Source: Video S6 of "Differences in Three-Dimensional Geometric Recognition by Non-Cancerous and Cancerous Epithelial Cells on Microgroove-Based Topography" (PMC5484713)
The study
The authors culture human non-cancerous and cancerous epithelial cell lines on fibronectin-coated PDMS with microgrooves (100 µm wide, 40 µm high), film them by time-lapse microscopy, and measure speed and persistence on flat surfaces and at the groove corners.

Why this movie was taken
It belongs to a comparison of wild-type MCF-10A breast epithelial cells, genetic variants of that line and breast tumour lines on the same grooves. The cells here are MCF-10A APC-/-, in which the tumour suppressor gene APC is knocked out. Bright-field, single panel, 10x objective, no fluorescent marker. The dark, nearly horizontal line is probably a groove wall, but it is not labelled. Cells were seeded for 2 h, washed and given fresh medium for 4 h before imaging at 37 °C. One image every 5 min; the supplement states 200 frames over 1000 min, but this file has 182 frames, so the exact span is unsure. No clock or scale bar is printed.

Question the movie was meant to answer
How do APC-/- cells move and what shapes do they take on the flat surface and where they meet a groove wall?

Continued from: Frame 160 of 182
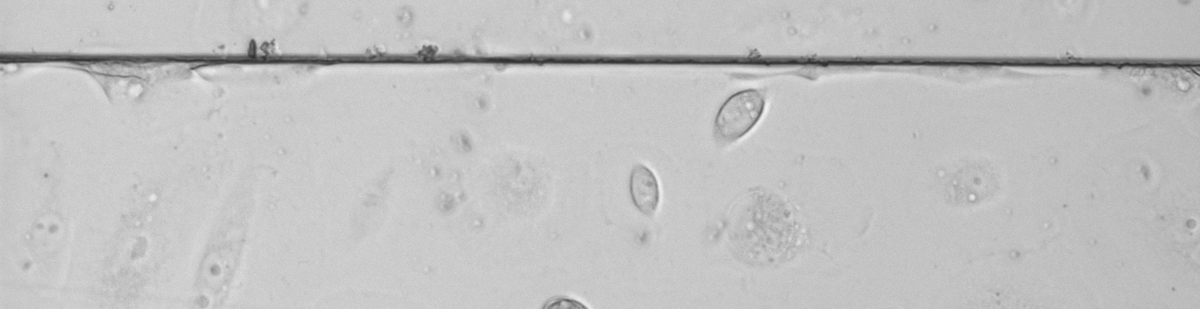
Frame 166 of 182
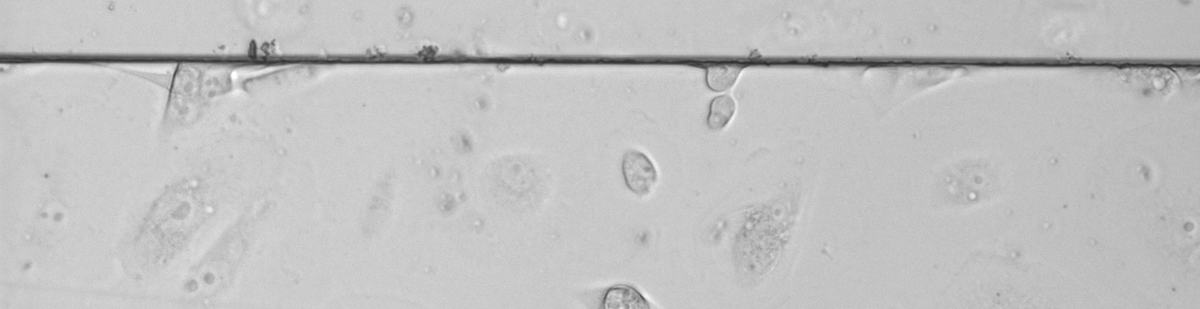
The cell that came off the wall has divided, the first division visible in this movie. It rounded from an oval into a smooth sphere within 5 min, stayed round for about 15 min, then became two small cells by the next frame, stacked roughly perpendicular to the wall. One daughter already sits against the corner, while the other stays on the floor. Its final detachment was therefore probably mitotic rounding, when adhesions weaken and cortical tension rises.

The entangled cells move as one unit, still going away from the field edge. Their rear wall anchor gave way over about 15 min, leaving a steep edge whose wall contact then advanced steadily while the floor tip lagged. Several nucleus-like discs lie side by side in the compact body and travel together, whereas the thin, taut sheet stretching back to the wall holds none. The sheet is probably a trailing margin still adhering, not a cell pulling free.

The captured cell draws in its long ends, puts a broad point onto the floor, then lowers again, with its nucleus shifting only a little along the corner. On the floor, the merged mass draws out a tapered side, and the small oval broadens without dividing.

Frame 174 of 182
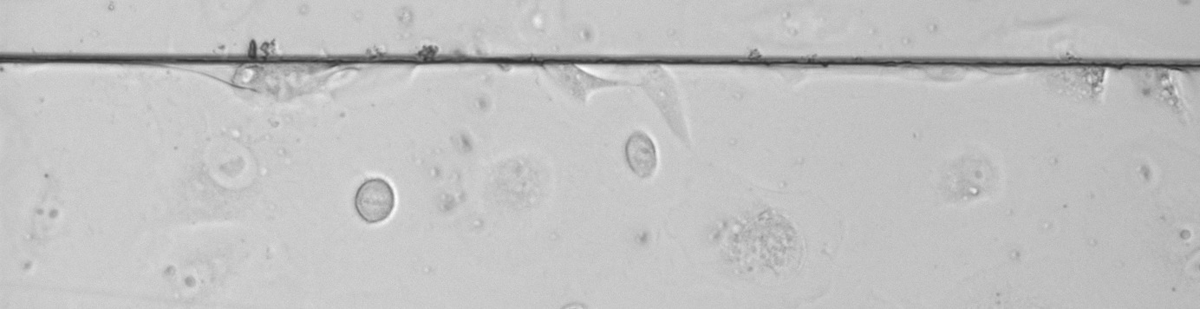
The two daughter cells have readhered and polarised along the corner in the same direction. The wall daughter stretched along the wall first, while the floor daughter stayed oval, then flattened and reached the wall. Within about 45 min of division the wall daughter leads and its sister follows with a long floor point; a thin link between them may be a contact or the remnant of the cytokinetic bridge. Integrin adhesion and cortical softening after mitosis probably allow this rapid respreading.

The entangled cells keep moving together: their steep rear edge advanced and shortened until the floor hold failed about 25–35 min in, drawing the body low along the wall with the taut sheet still attached behind. One rear disc has become a sharply outlined round body with a bright vacuole. It may be a cell rounded up beneath its neighbour, or one being enclosed by it; in other epithelial cells, rounding and deadhesion permit such entosis (PMC5505699), but bright field cannot show enclosure.

On the floor, the faint spindle was replaced within 10 min by a smooth sphere with a faint central band, possibly a metaphase plate, so mitosis is likely but unproven. The large thin cell flattens as its nucleus advances and appears wider. The merged mass withdraws its taper into a disc; the small oval still has not divided.

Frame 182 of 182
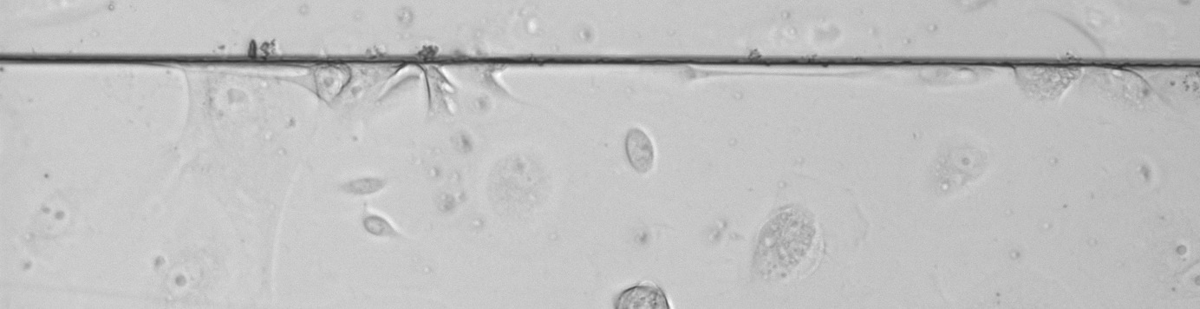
The rounded floor cell has divided, confirming the earlier central band as a metaphase plate. It was still a sphere after 5 min, elongated and furrowed at 10 min with small blebs at its poles, and split by 15 min into two cells set across the band, as expected when the spindle fixes the cleavage plane. The daughters first rounded, then stretched into spindles within 20–25 min of the split, still joined by a thin thread, so adhesion returns quickly, as in the wall division.

The wall sisters kept gliding the same way. The leader rounded up and moved fast, then slowed and crumpled into radiating folds as it met the entangled cells advancing toward it; its sister lost its long floor tail in about 5 min and closed up behind. Contact probably blocked the front while contraction continued. The round body at the rear of the entangled cells is still sharply outlined, so enclosure or close overlap remains possible.

The captured cell sends a long, thin process along the corner. The large thin floor cell's nucleus jumped wallward midway, and taut edges now outline a sheet near the corner. The merged mass polarised behind a broad lamella. Alignment, stalling and overlap at the corner thus recur in these APC-/- cells, but attributing them to APC loss needs wild-type comparison.

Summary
APC-/- cells crawl by integrin-based traction: protrusion probably advances the front while actomyosin tension pulls the rear until its adhesions fail. The probable groove wall gives cells a second adhesive surface and an axis. A narrow cell glided along it for about 110 min until the field edge. Floor cells reached the corner by about 45, 155 and 710 min. The first ran along it behind a neighbour until both stalled, at about 270–290 min, close behind the second, which lay nearly still. From about 350 min both reversed and glided back. From about 505 min the first cell slowed against an oncoming cell; they overlapped without passing, and from about 750 min the entangled cells travelled back together, still joined at 905 min. Floor cells mostly switched between spread and compact shapes, with slower, less sustained travel. One cell beside the wall divided at about 820 min and one on the floor at about 880 min; the wall daughters aligned with the corner within 45 min.

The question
The movie answers this partly. On the floor, cells are broad discs, thin sheets, ovals or reversible spindles; some translocate, often changing direction, while others stay nearly in place (frames 1, 16, 69, 145). At the wall, they become tailed or triangular bodies with taut, concave edges between wall and floor anchors, or low strips when floor adhesion fails. They move mainly along the corner, in either direction, with long runs, stalls and reversals (2–23, 39, 69–97). Contacts stall, turn or entangle them (52–84, 107–145, 182). Few cells, faint margins, uncertain identities and no scale bar prevent firm speed or persistence values. In the paper's wild-type movie (Video S1), the few cells at the wall are mostly compact domes or low mounds that also glide along it, without the long floor tails seen here. That groove shows two close walls and fewer cells, so the difference cannot be assigned to APC loss.

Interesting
First, wall and floor anchors at the rear release out of step, with the floor tail often lagging (frames 23, 52, 84). The two surfaces may support adhesions of different strength or turnover. The pattern is well supported; the cause is a guess. Paxillin-GFP imaging in three dimensions, with and without myosin inhibition, would test it.

Second, meetings at the corner had different outcomes: two queued cells turned back (52–84), while a head-on pair overlapped, stuck and later moved as a unit (107–182). Reversal, sticking and walking past are all known outcomes on narrow tracks (PMC5161303). Contact inhibition may be incomplete, or the corner may leave little room to turn. A sharply outlined round body in the stuck cells could be a cell beneath or inside another. Confidence is moderate for the outcomes and low for enclosure. Membrane labels in two colours and a Rac sensor, compared with wild type and with flat surfaces, would separate these.

Third, a vacuole-rich touching pair repeatedly overlapped and separated, then became one granular mass that later polarised as a unit (69, 125, 145, 182). Fusion, engulfment or stacking could explain this; confidence in any one is low. Mixed membrane and nuclear labels would distinguish them, and dextran uptake would test whether the vacuoles are macropinosomes.

